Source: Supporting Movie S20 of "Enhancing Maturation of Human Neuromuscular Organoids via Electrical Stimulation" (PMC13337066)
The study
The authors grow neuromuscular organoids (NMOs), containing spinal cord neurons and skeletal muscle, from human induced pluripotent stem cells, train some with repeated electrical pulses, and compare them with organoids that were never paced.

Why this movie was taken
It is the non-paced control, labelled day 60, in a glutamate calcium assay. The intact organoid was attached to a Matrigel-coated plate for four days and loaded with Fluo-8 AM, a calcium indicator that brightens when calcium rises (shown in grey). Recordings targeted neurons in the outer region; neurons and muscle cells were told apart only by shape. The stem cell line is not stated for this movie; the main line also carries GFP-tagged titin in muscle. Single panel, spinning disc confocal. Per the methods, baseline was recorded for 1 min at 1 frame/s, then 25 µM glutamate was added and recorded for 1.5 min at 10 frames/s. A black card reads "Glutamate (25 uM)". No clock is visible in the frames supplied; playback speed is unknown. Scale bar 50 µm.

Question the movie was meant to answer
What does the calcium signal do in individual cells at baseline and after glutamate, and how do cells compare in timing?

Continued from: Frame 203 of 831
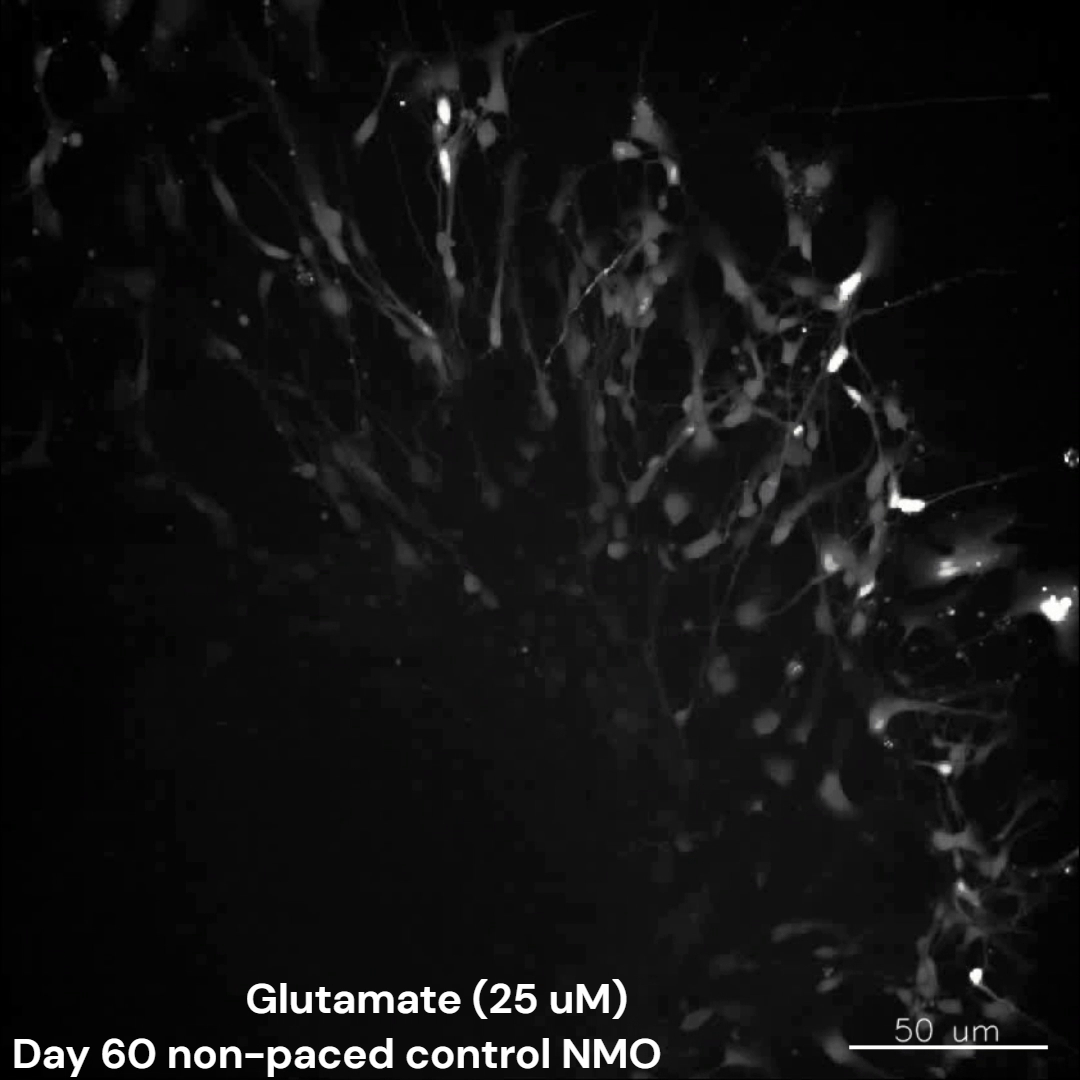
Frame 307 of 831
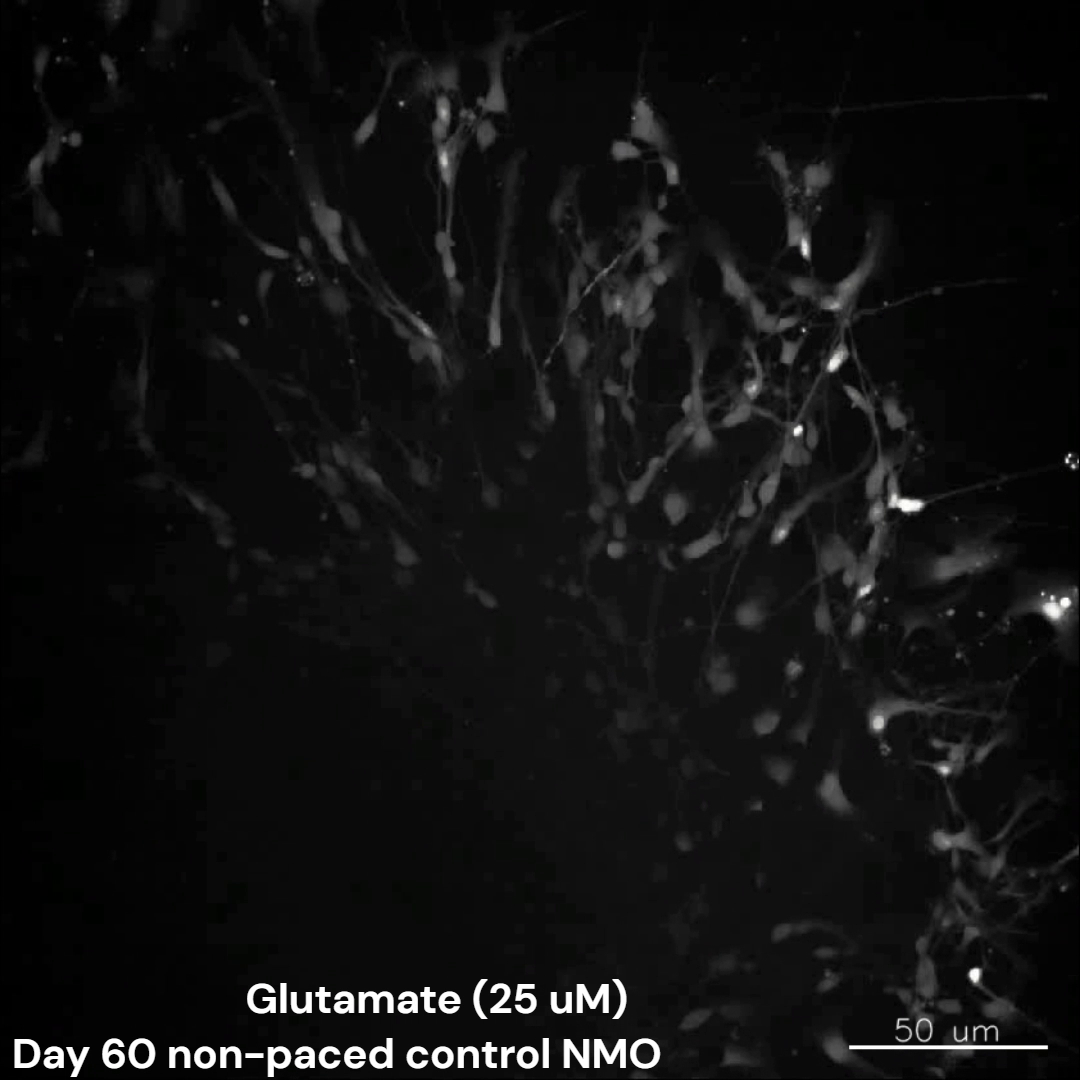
The broad calcium response peaks and then turns to clearance, cell by cell. The typical outer soma reaches about a quarter above its pre-glutamate level early to mid-interval, then starts to fall. The rounded soma at the lower edge of the right-hand cluster dims first, the two stacked somata in the upper bundle fade together mainly through the middle, and bright somata near the cluster's top lose much of their signal later. If frames are successive at 10 frames/s, this takes about 10 seconds. Pumps and exchangers are probably catching up as receptor desensitization or reduced firing limits entry. Timing differs too much between cells for focus drift or bleaching alone.

A few cells peak only now: the spot in the arched cell below the broad cell, the inner end of an elongated cell, and small somata in the upper middle and on the cluster's inner side. The small soma at the cluster's top, which had risen early and faded, rises a second time and is still bright at the end. Delayed network input, renewed firing or a slow direct response could explain these.

The broad cell's streaks fade while its outline remains, favouring a slow calcium transient over an overlying process. The displaced cell stays at the top of the display range, so a change in its calcium could be hidden.

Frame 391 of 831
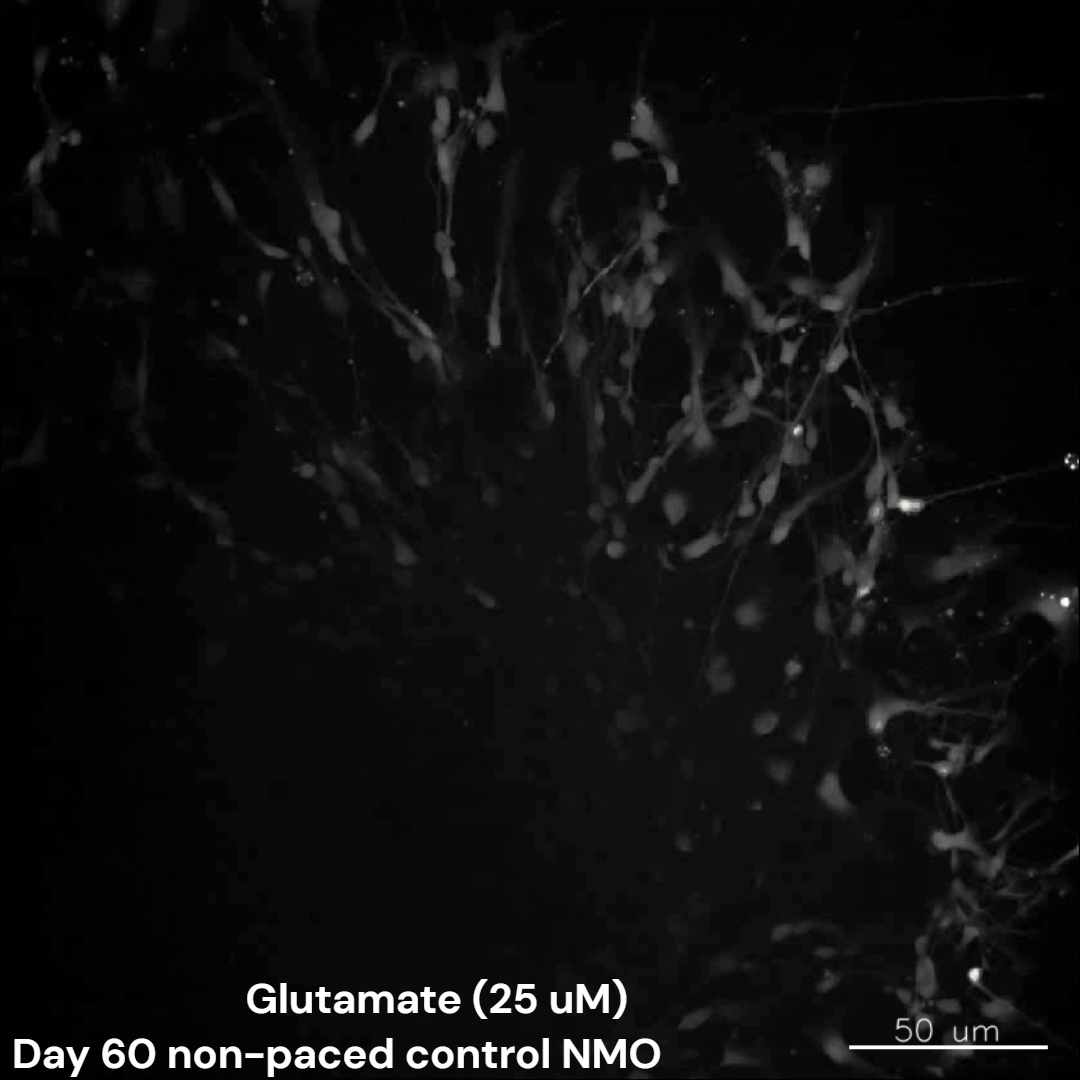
The late-responding neuron-like cells now clear their calcium too, so the glutamate response is winding down in most cells that joined it. The small soma at the top of the right-hand cluster ends its second rise, and the inner end of the elongated cell and the spot in the arched cell below the broad cell lose most of their excess signal. The small upright soma beside the displaced cell, high ever since glutamate arrived, also falls steeply, and another bright soma near the cluster's top fades gradually. If frames are successive at 10 frames/s, this takes about 8 seconds, which fits steady extrusion by pumps and exchangers once calcium entry slows. Milder dimming elsewhere suggests some bleaching or focus drift, but these somata fall much further than their neighbours.

The displaced cell and the lower-right soma remain bright but have begun to fade, so their calcium may be poorly controlled or their dye loading heavy. The round soma just below the displaced cell brightens slightly midway, possibly a weak second transient. No coordinated second wave appears.

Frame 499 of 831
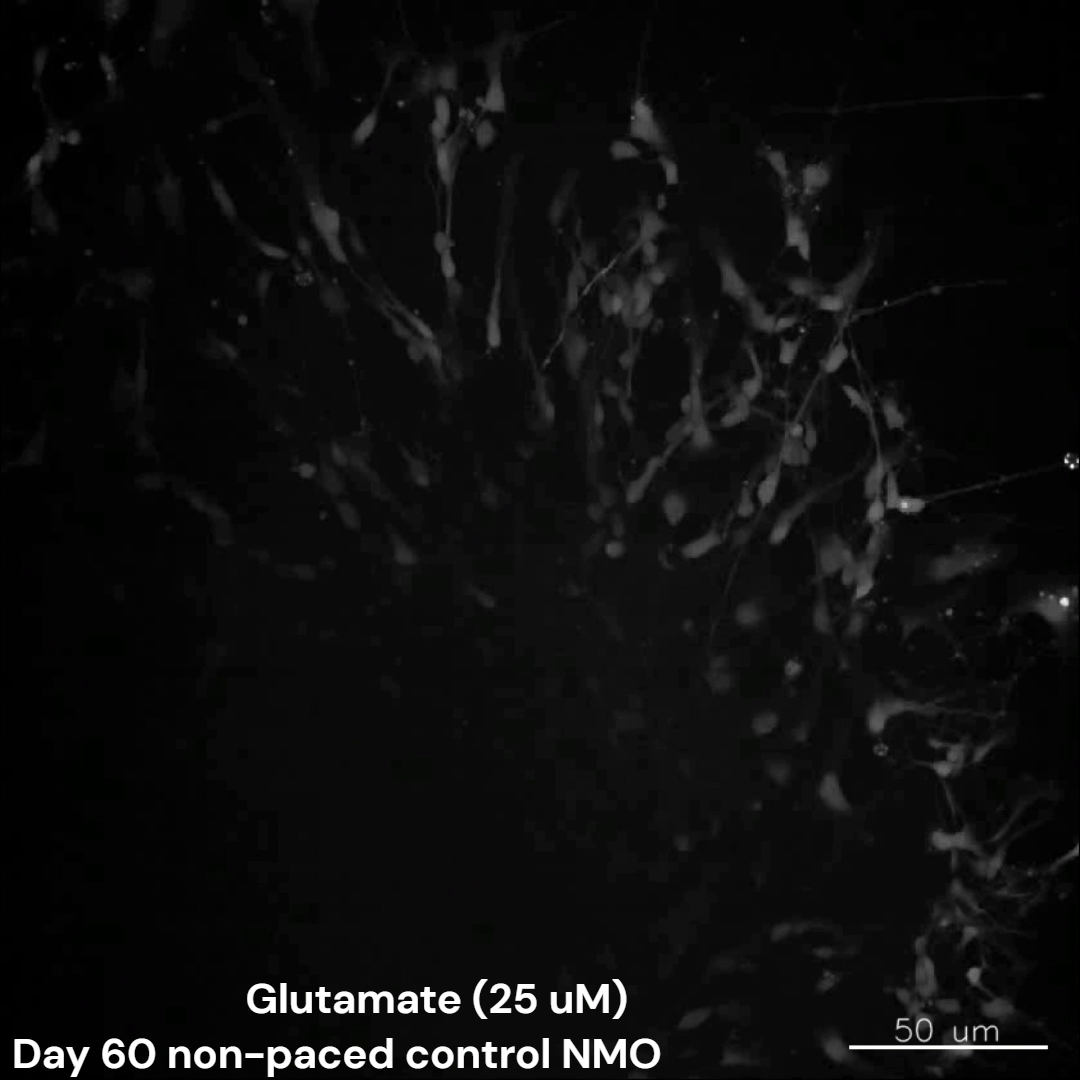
Even the neuron-like cells that had held the highest signal are now losing it. The displaced cell at the edge of the right-hand cluster, bright since baseline, fades gradually until only a small spot in its soma stands out. The lower-right soma falls close to its neighbours' level, and the bright spots in a soma near the cluster's centre and at its lower edge also shrink. If frames are successive at 10 frames/s, this takes about 11 seconds.

These losses far exceed the mild dimming elsewhere, which bleaching or focus drift could explain. Pumps and exchangers are probably lowering long-raised calcium, so heavy dye loading alone, which I suggested earlier, no longer accounts for these cells. Dye leaking from a damaged cell would look similar, although the displaced cell keeps its soma and process.

The small soma beside it settles back too, and no new cell clearly joins. With glutamate presumably still present, receptor desensitization probably limits further responses.

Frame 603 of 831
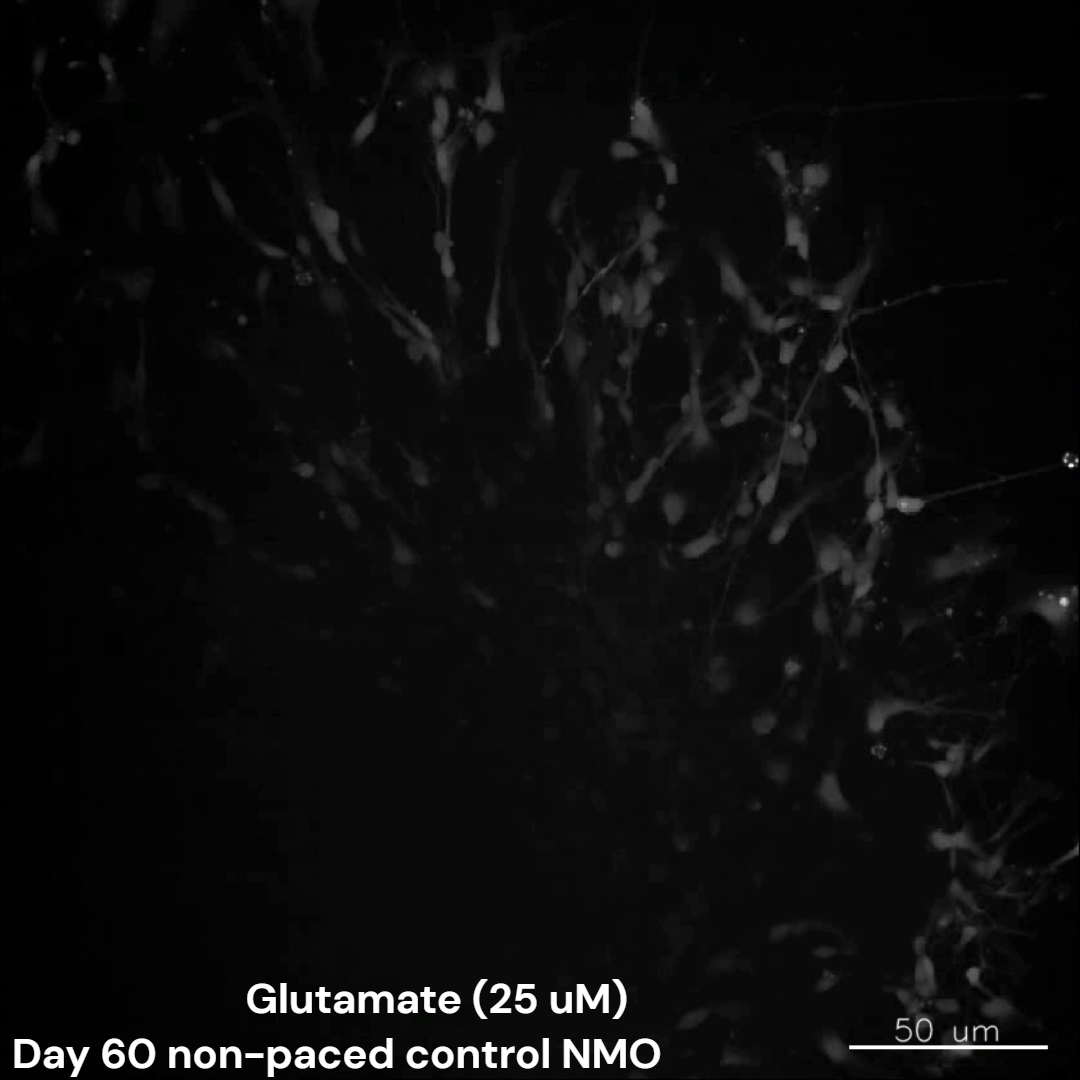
The rounded cell at the lower edge of the right-hand cluster fires a large, isolated calcium transient while the rest of the culture stays quiet. This is the cell that fired four times at baseline and then responded strongly to glutamate, so it is probably resuming its own intermittent activity. Its soma brightens slightly at first, then sharply near mid-interval, most strongly on its inner side, to roughly two and a half times its level before the event. Most of the excess signal is lost soon after, leaving a faint residue at the end. If frames are successive at 10 frames/s, the steep rise takes about 2 seconds and the decay about 5.

A burst of firing opening voltage-gated calcium channels, or store release, could produce this fast rise, with pumps and exchangers then clearing the calcium. A thin process on the soma's inner side becomes visible with the peak and remains, so calcium may have risen there too, although slight refocusing could also reveal it.

Adjacent somata do not follow, so no spread is evident. Late glutamate-driven input remains possible, but firing before glutamate shows that this cell does not need added glutamate to be active. Desensitization, which I suggested earlier, clearly does not silence every cell.

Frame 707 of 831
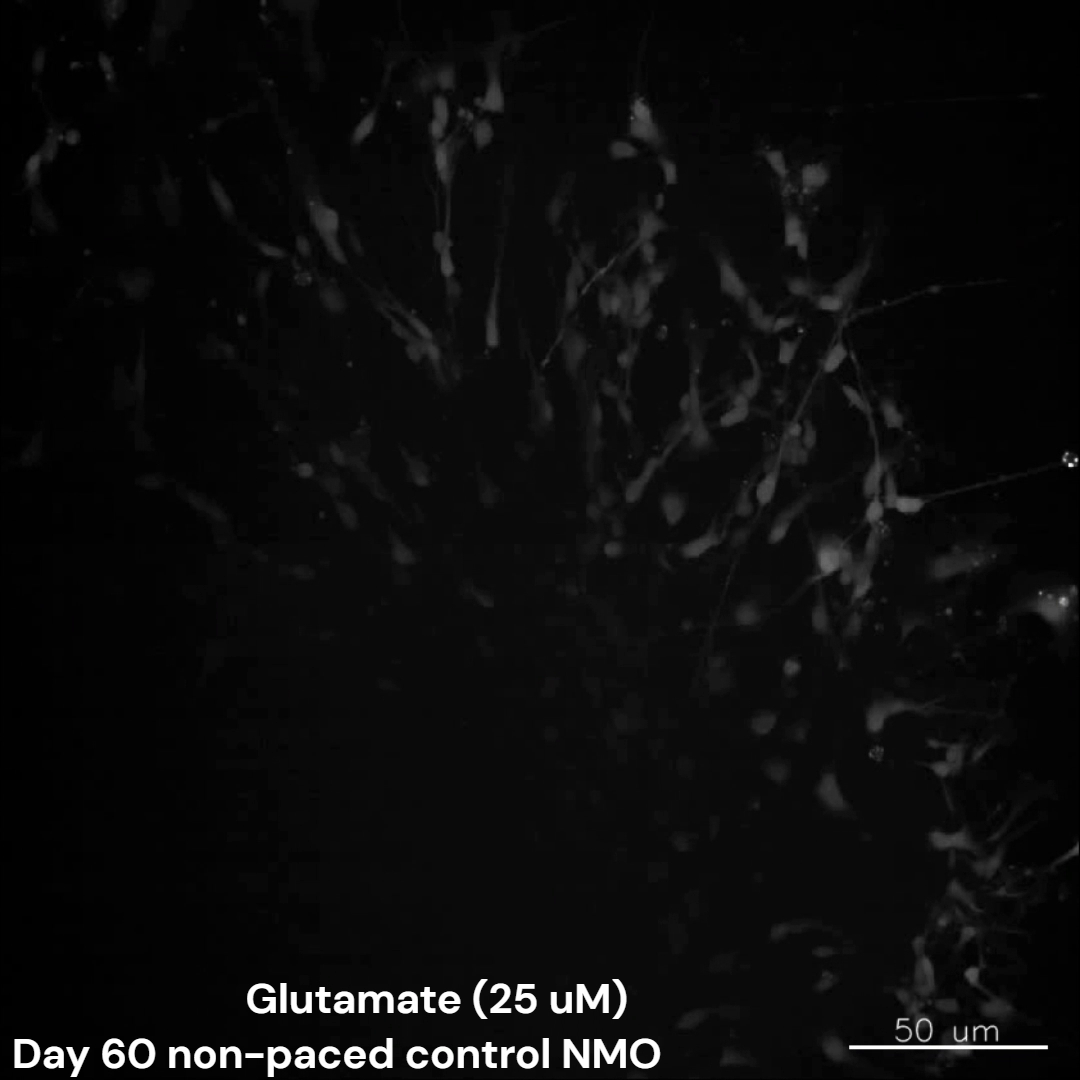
The same neuron-like cell at the lower edge of the right-hand cluster raises its calcium again, while its neighbours stay quiet. Its rounded soma changes little at first, then brightens clearly late in the interval, peaking just before the end and still bright there, most intensely in a small inner region. If frames are successive at 10 frames/s, this rise starts roughly 12 to 15 seconds after the earlier one, and its peak is lower. With its four baseline transients, which were also separated by seconds to tens of seconds, this makes a dye or focus artefact unlikely and suggests intermittent firing or repeated store release in an intrinsically excitable cell, though steady synaptic drive could do the same. Lingering glutamate need not be the trigger.

The displaced cell loses much of the bright spot left in its soma, continuing its slow calcium decline. Several other somata and fine processes dim slightly together, which bleaching or a small focus drift could explain. No neighbouring cell follows the active one, so there is still no visible sign of spread or network synchrony.

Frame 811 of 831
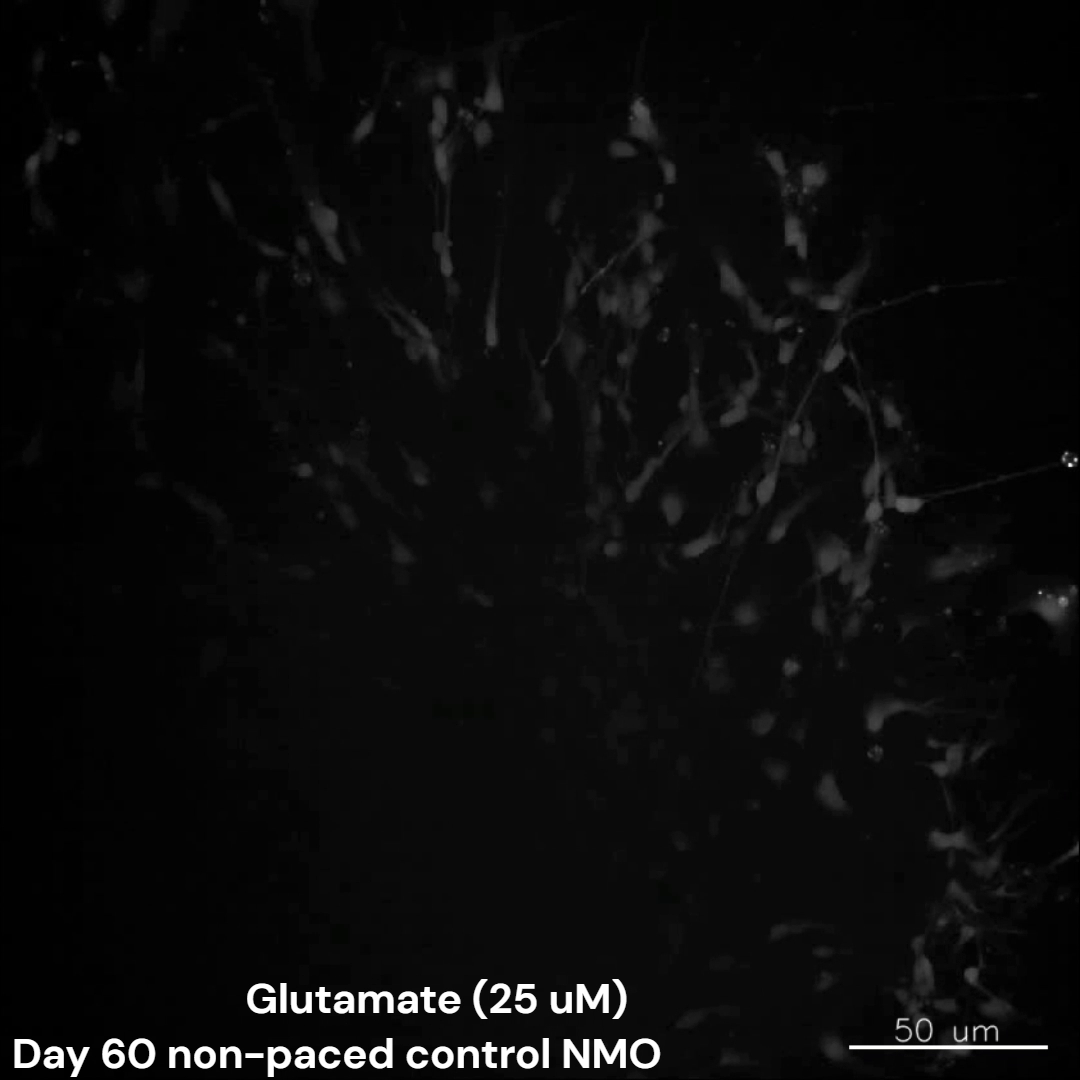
The intermittently active neuron-like cell at the lower edge of the right-hand cluster clears its latest calcium rise, and the culture ends the interval quiet. Its rounded soma loses most of the excess signal early, then fades more slowly to near its neighbours' level. If frames are successive at 10 frames/s, most of this takes about 3 to 5 seconds, similar to its previous decay, so the same pumps and exchangers are probably restoring calcium after each brief load.

The thin process on its inner side fades too, while other neurites nearby stay visible. That favours calcium having spread into this process over the refocusing I allowed for earlier, although focus may still contribute.

No neighbour joins. The remaining cells dim only slightly, together, as bleaching or mild drift would produce. The visible response to glutamate in this unpaced culture was therefore widespread but uneven and staggered: a modest rise in most outer somata, large single transients in some, repeats in a few, and no tight network synchrony.

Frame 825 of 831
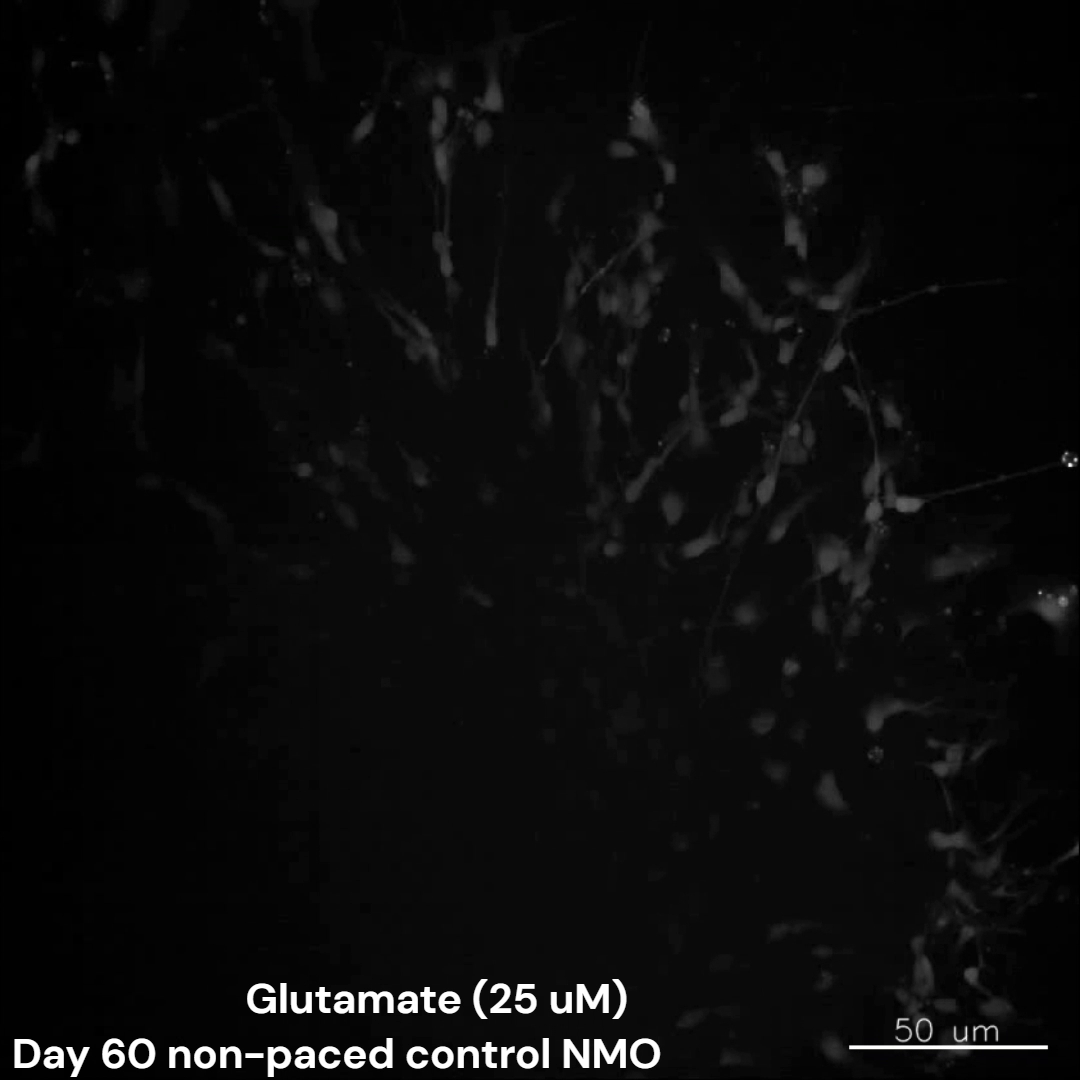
The neuron-like cells stay quiet: no soma or neurite makes a clear calcium transient over this interval, about 1.4 seconds if frames are successive at 10 frames/s. The intermittently active cell at the lower edge of the right-hand cluster edges up by only about 6% at its inner side while its touching neighbour is flat, which could be the foot of another slow rise or noise. The two stacked somata in the upper bundle and the displaced cell hold steady.

With glutamate presumably still in the medium, this quiet suggests that calcium entry is now low enough for pumps and exchangers to balance it, probably because receptors have desensitized or firing has stopped. Somata and processes keep their outlines, so there is no sign of late calcium overload or swelling, although dim Fluo-8 alone cannot prove the cells are healthy. So short a window also cannot exclude further isolated transients, since the active cell's last two rises were more than ten seconds apart.

